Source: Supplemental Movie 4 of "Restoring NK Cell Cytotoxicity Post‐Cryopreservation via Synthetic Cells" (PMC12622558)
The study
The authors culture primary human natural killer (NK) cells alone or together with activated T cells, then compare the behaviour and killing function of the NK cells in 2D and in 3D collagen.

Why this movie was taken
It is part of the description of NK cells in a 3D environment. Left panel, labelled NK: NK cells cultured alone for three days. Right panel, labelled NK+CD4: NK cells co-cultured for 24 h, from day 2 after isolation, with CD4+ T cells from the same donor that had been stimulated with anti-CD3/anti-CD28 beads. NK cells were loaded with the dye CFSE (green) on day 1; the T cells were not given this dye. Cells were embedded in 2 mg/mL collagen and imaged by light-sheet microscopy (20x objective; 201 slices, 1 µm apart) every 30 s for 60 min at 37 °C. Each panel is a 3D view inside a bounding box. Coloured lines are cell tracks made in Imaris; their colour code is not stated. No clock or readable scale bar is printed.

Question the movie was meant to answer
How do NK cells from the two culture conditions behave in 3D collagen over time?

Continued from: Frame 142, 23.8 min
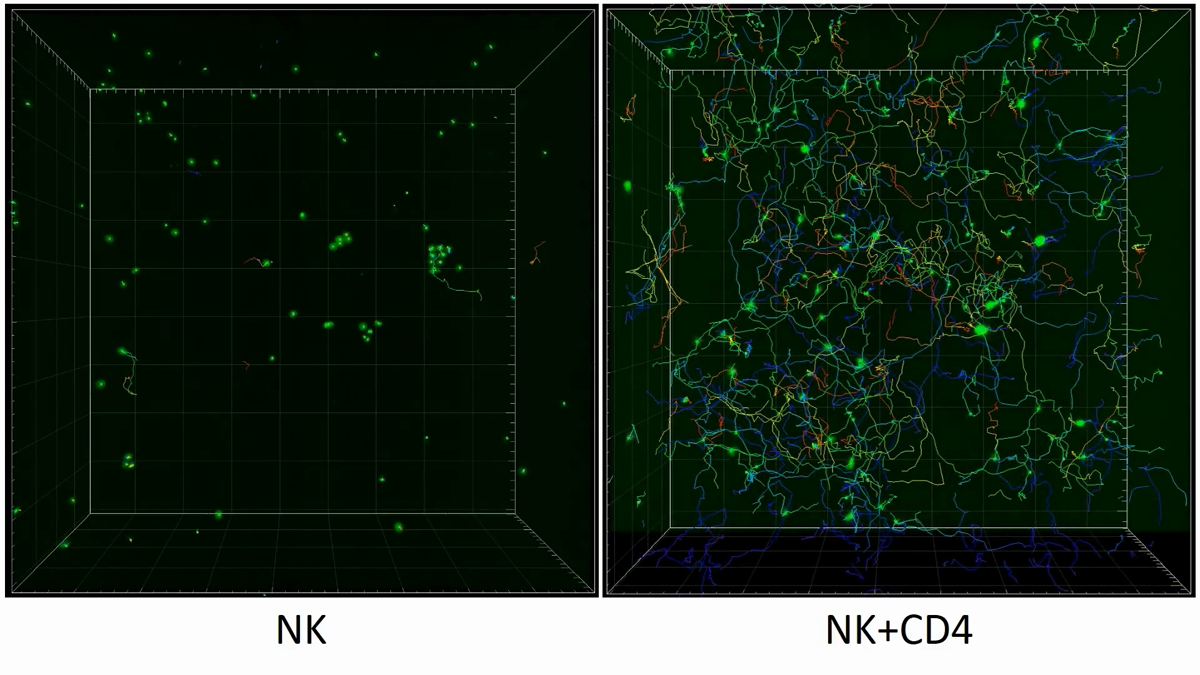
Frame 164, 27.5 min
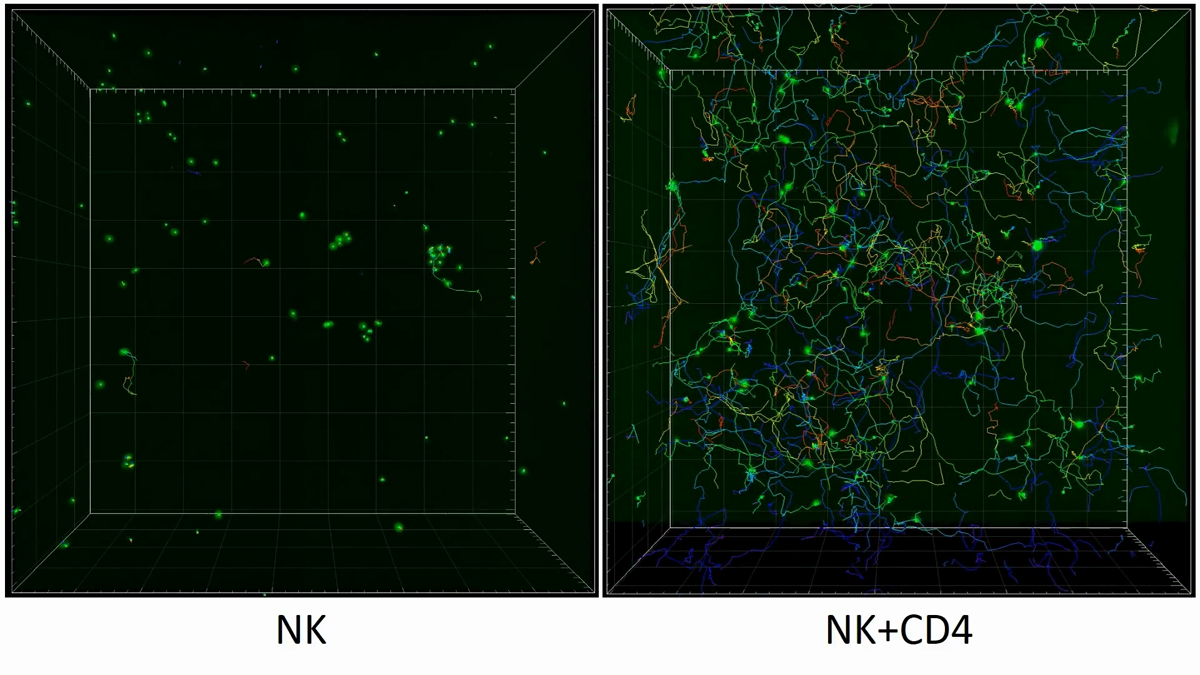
Co-cultured NK cells continue stop-and-go crawling, and one close encounter has now continued for about three minutes. The cell that curved back to the bright central body hovers beside it, then draws closer in the last minute or so until the two nearly touch. Probable adhesion or a shared pore could hold it there; overlap in depth remains possible, and neither lasting attachment nor killing can be inferred.

Elsewhere, one NK cell in the lower half stretches leftward for about four body widths, quickest in the first two and a half minutes. Another, in the upper part, waits about two minutes before moving up and left. These opposite rhythms suggest that front-rear polarity is lost and rebuilt cell by cell. The bright body above and right of the centre remains nearly fixed.

Among NK cells cultured alone, one slips out of the lower edge of the largest cluster and moves off along its drawn track. That cluster is therefore not permanently locked together, although nearly all other cells stay put, so rare migration still fits best.

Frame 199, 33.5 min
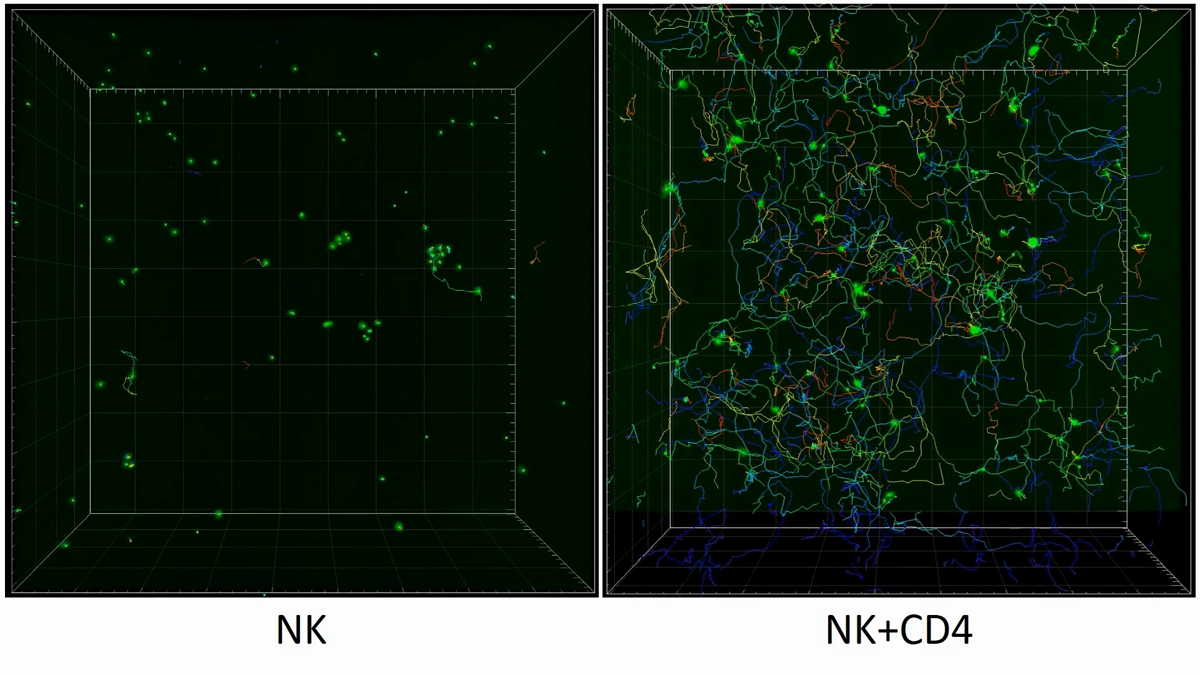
Culture alone leaves a few NK cells fully able to migrate, so the conditions seem to differ strongly in how many cells crawl. The cell that left the largest cluster goes three to four body widths along its track, leaving the other cluster cells in place, and one on the left side moves down by about three, while nearly all others stay put. Collagen is therefore passable for unhelped NK cells. Most probably lack the activation to polarise, though poor health remains possible. In another study on flat surfaces, most resting human NK cells spent nearly all their time in arrest, and IL-2 activation made arrest less common (PMC3945532).

In the co-culture, a bright NK cell in the upper left crawls leftward in uneven steps, between four and five body widths in six minutes. The unhelped movers are somewhat slower, covering about two thirds of the distance a typical moving co-cultured cell does in two minutes. T-cell help therefore probably recruits more cells into amoeboid movement and may also speed it up, but so few unhelped movers cannot settle this.

The central body stays nearly fixed, and its close companion leaves from about 28 minutes, moving up and to its right. That near-contact was therefore brief.

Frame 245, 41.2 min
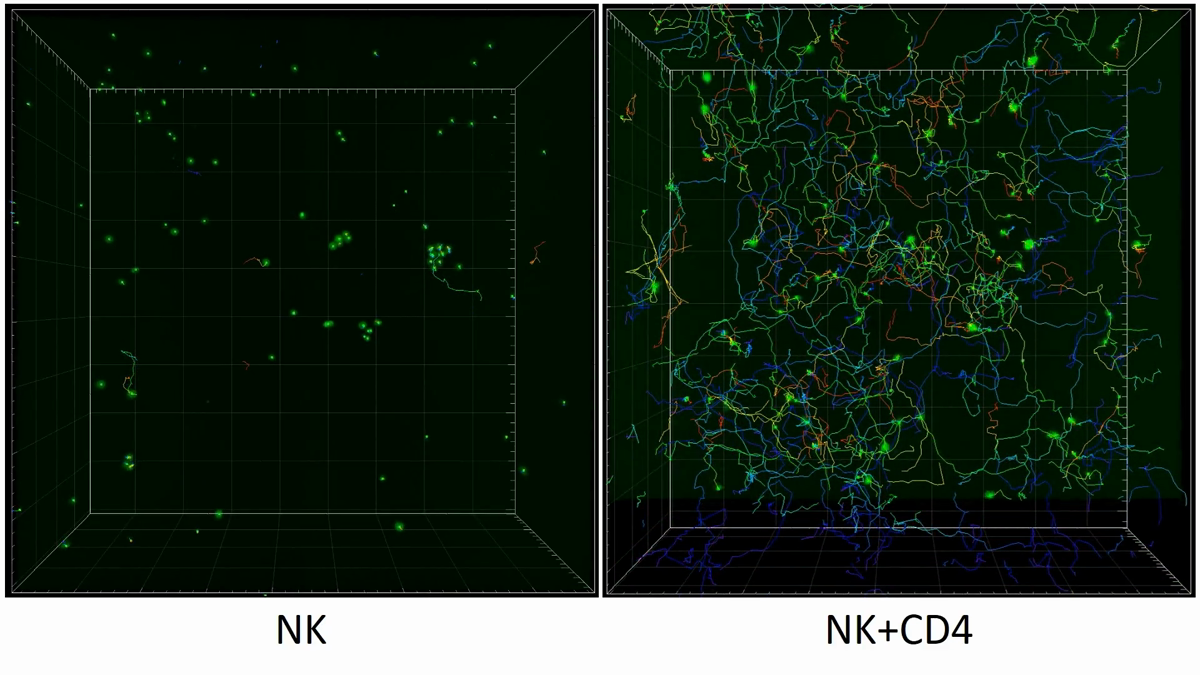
Co-cultured NK cells keep migrating, and some bright bodies now look like several cells in brief contact. A bright mass in the middle of the gel loosens after about two minutes: one NK cell crawls up and right for about six body widths, while smaller bodies linger behind. This supports releasable adhesion, although overlap in depth could mimic it. Below it, another NK cell creeps at first, then travels faster downward, about five body widths in all. In the upper left, two NK cells converge, nearly meet and then part, again with no lasting hold. Probably each cell keeps rebuilding its actin-rich front as it searches. The anchored bright bodies right of the middle still barely move.

Among NK cells cultured alone, the one on the left side edges down one or two body widths. The cell that left the cluster pauses, then disappears at its track's end; it may have left the imaged depth, and lysis cannot be inferred. Nearly all others stay fixed, so rare migration persists past 40 minutes.

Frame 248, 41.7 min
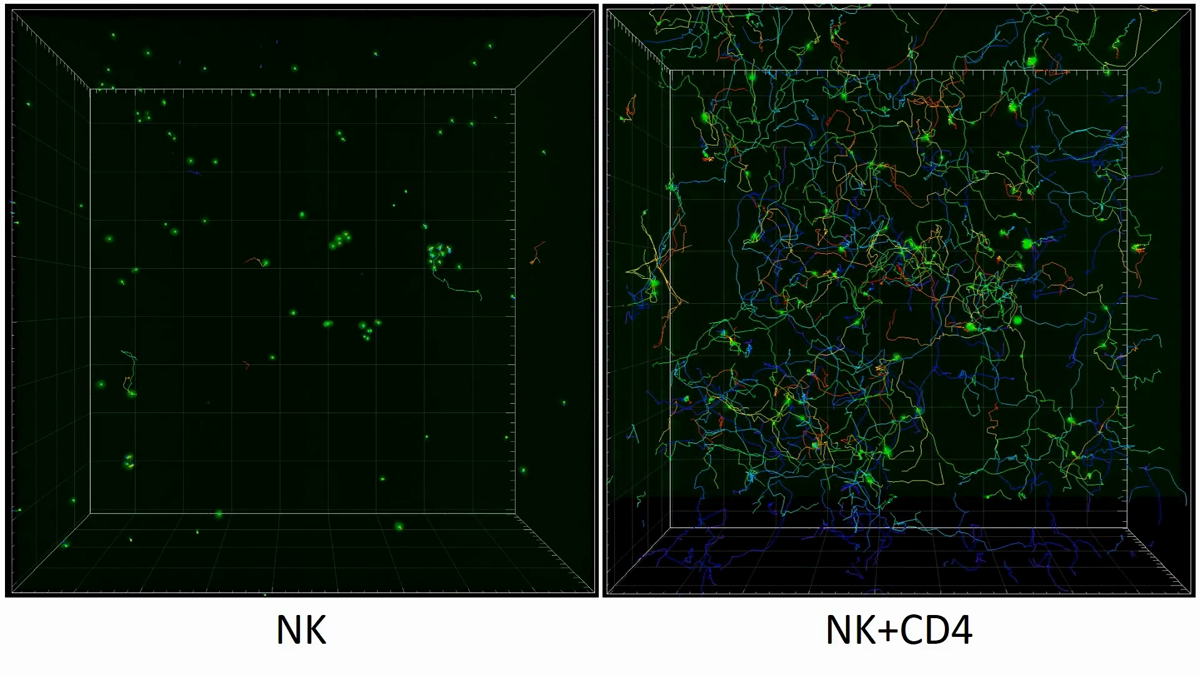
Co-cultured NK cells continue crawling in small steps over this half minute. The NK cell that recently migrated up and right out of the bright mass in the middle of the gel now stretches down and to its right. That probably shows the same cell re-forming its actin-rich front on another side, though a second cell overlapping in depth would look similar. Other NK cells in the lower half and upper left shift by about a body width or less, while the anchored bright bodies right of the middle stay fixed.

A round, bright NK cell appears abruptly a few body widths to the right of the lower anchored body, too suddenly for growth, division or reporter change, so it probably entered the imaged depth. In the lower right, a bright cell shrinks almost to nothing as it reaches the shifting lower edge of the imaged volume, so it was probably cut off by that edge. Neither change shows recruitment or death.

NK cells cultured alone do not visibly move, and their clusters hold, so the contrast persists.

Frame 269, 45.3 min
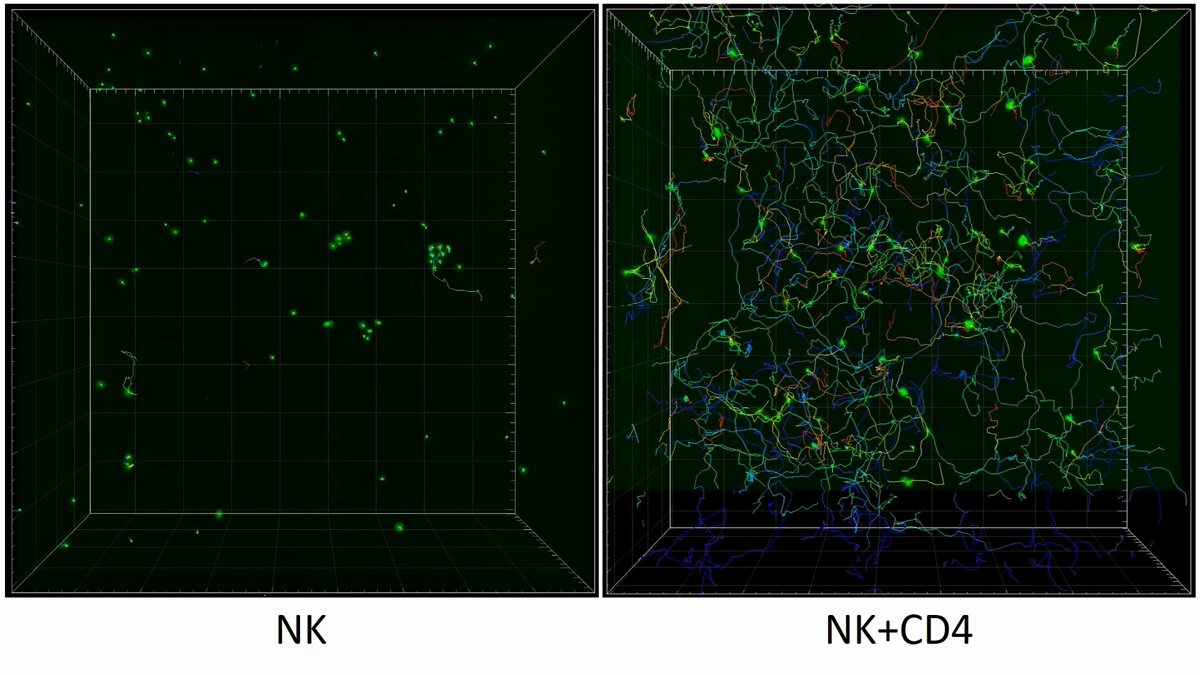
Co-cultured NK cells still show sustained, individually timed migration, and the stretched body in the middle of the gel now seems to follow through. Its bright mass shifts down and right by about three body widths, which supports one NK cell advancing behind its front, although two cells parting remains possible.

Lower down, two NK cells move apart: one goes down and right by about three body widths, the other up and left by about two. Opposite headings again favour local searching over a shared gradient. On the far left, a cell creeps for about two minutes, then steps left more quickly along its track, probably as a stable actin-rich front re-forms or a pore gives way.

The round cell that appeared beside the lower anchored body is gone again, fitting movement through the imaged depth over recruitment. Both anchored bodies barely move.

NK cells cultured alone stay in place, with clusters intact; the cell on the left side that moved earlier is now almost still, so even their rare movers pause.

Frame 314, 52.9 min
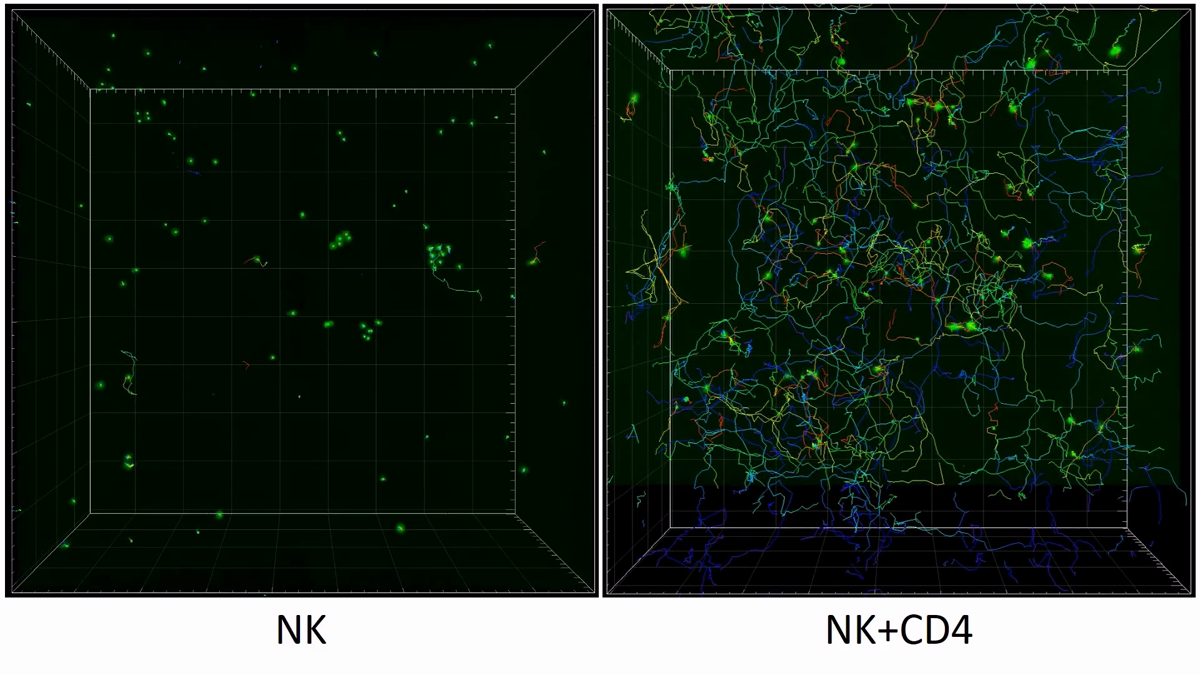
Co-cultured NK cells still meet and part, and one encounter shows how different the outcomes can be. On the far left, two NK cells converge over about two and a half minutes and seem to meet. They then leave along diverging routes, one rightward, the other downward. This strengthens the case for brief, releasable contact or a shared pore junction, though overlap in depth remains possible.

The NK cell from the middle of the gel continues downward by about five body widths, elongated with a thin tail behind it, as expected when a rear is dragged through pores. By about 50 minutes it is beside the lower anchored body but still a body width short of it; it then turns, stretches sideways and reaches it only at about 52 minutes. Attraction, a shared pore or chance could explain the turn; no killing can be inferred. In the upper left, another NK cell creeps down, pauses, then reverses up and left before vanishing, consistent with its actin-rich front being rebuilt on another side.

Among NK cells cultured alone, the one on the left side moves up by about two body widths and then rests, another shifts slightly along its track, and a further cell appears near the right side at about 50 minutes and creeps along its own track. Clusters and most singles stay fixed. Rare migration therefore persists, with pauses that can end.

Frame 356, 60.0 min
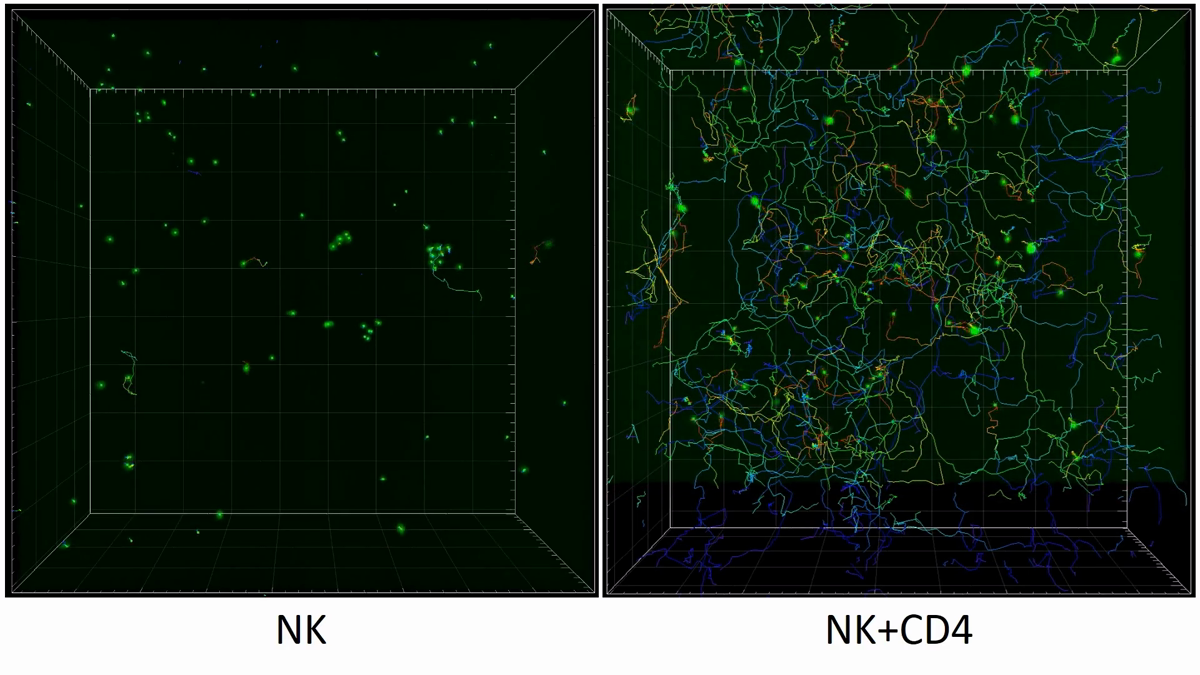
Co-cultured NK cells are still migrating after an hour, so their motility is sustained and not a brief response to embedding. One cell above the middle crawls down and rightward by about six body widths in seven minutes. Another in the upper left drifts left and up, then edges back down. A third, left of the middle, heads down and right before turning up, again consistent with an actin-rich front re-forming as the cell steers.

The lower anchored body and its companion round up into one mass, whose labelled area stays well above that of the anchored body alone, often nearly double, until about 57.5 minutes and returns to single size by the end. The two therefore probably stay pressed together, or overlapped in depth, for about five minutes before the companion leaves, perhaps in depth, since its departure is not clearly seen.

Among NK cells cultured alone, one left of centre and one near the right side move about two body widths along their tracks, while clusters and most singles stay fixed. A cell that appears low and left of centre probably entered the imaged depth.

Over the hour, T-cell co-culture goes with many more searching NK cells. IL-2 is a plausible cause, but neither signal nor killing was seen.

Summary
NK cells search tissue by amoeboid crawling: in lymphocytes generally, actin pushes the front through matrix pores and myosin contraction draws the nucleus and rear after it. From 0 to 60 min, most NK cells from T-cell co-culture crawled through the collagen; in any two minutes about two thirds of those that could be followed moved by more than about half a body width. Neighbours took different headings from 2.2 min, which shared drift cannot explain. By 13.4 min some cells stretched along their path, then turned; pauses and reversals continued to 60 min, suggesting polarity was repeatedly lost and rebuilt, although neither actin nor myosin was labelled. Fast movers covered roughly a body width per minute, about 10 µm/min if cells are 10 µm wide, near the top of the 0.3–9.4 µm/min reported for IL-2-activated NK cells in collagen (PMC6650390). Some bright bodies barely moved. NK cells cultured alone mostly stayed in place with clusters intact, but a few crawled, notably one that worked its way out of the largest cluster (leaving at about 24 min and travelling until about 36 min). T-cell signals such as IL-2 probably prime NK cells for polarised migration; the movie shows neither the signal nor killing.

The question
NK cells cultured alone are mostly immobile in 3D collagen, with a handful of intermittent movers. NK cells co-cultured with activated CD4+ T cells mostly explore widely, turning and pausing. The dense, winding tracks at 0.0 min predict this, and cell positions at 13.4, 19.4, 41.2 and 60.0 min confirm it, while the clusters of NK cells cultured alone remain recognisable. The movie answers clearly for these two fields, but only partly for the conditions in general: there is one field each and no readable scale, and drift correction, a slow shared shift of the co-culture gel and cells leaving the imaged volume complicate tracking. It cannot identify the T-cell signal or show killing.

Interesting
1. A few unhelped NK cells crawl well (19–37 and 45–60 min), at roughly two thirds of the two-minute displacement of moving co-cultured cells. Co-culture may therefore mainly raise the fraction that migrates, with a smaller gain in speed. This resembles flat-surface work in which IL-2 activation chiefly reduced time spent in arrest (PMC3945532). Confidence is moderate for the fraction and low for the speed, as unhelped movers are few. Compare moving fraction and speed while moving across donors, with viability dye, IL-2 blockade and IL-2 alone.

2. Co-cultured NK cells often approach and separate (about 10, 28, 40 and 47 min), usually within a minute or two, but one pair stayed merged for about five minutes (52–57 min). This could mean weak, releasable adhesion or shared pores. Confidence is low, because overlap in depth can mimic contact and T cells are unlabelled. Label both cell types, measure contact times in 3D, compare with randomised tracks, and block LFA-1.

3. Some bodies stay nearly anchored among crawlers, shifting only with the gel. They could be clumps, dying or unpolarised cells, or NK cells held by unseen T cells. That they move little is fairly certain; the cause is not. Use viability, nuclear, actin and T-cell labels at higher resolution.

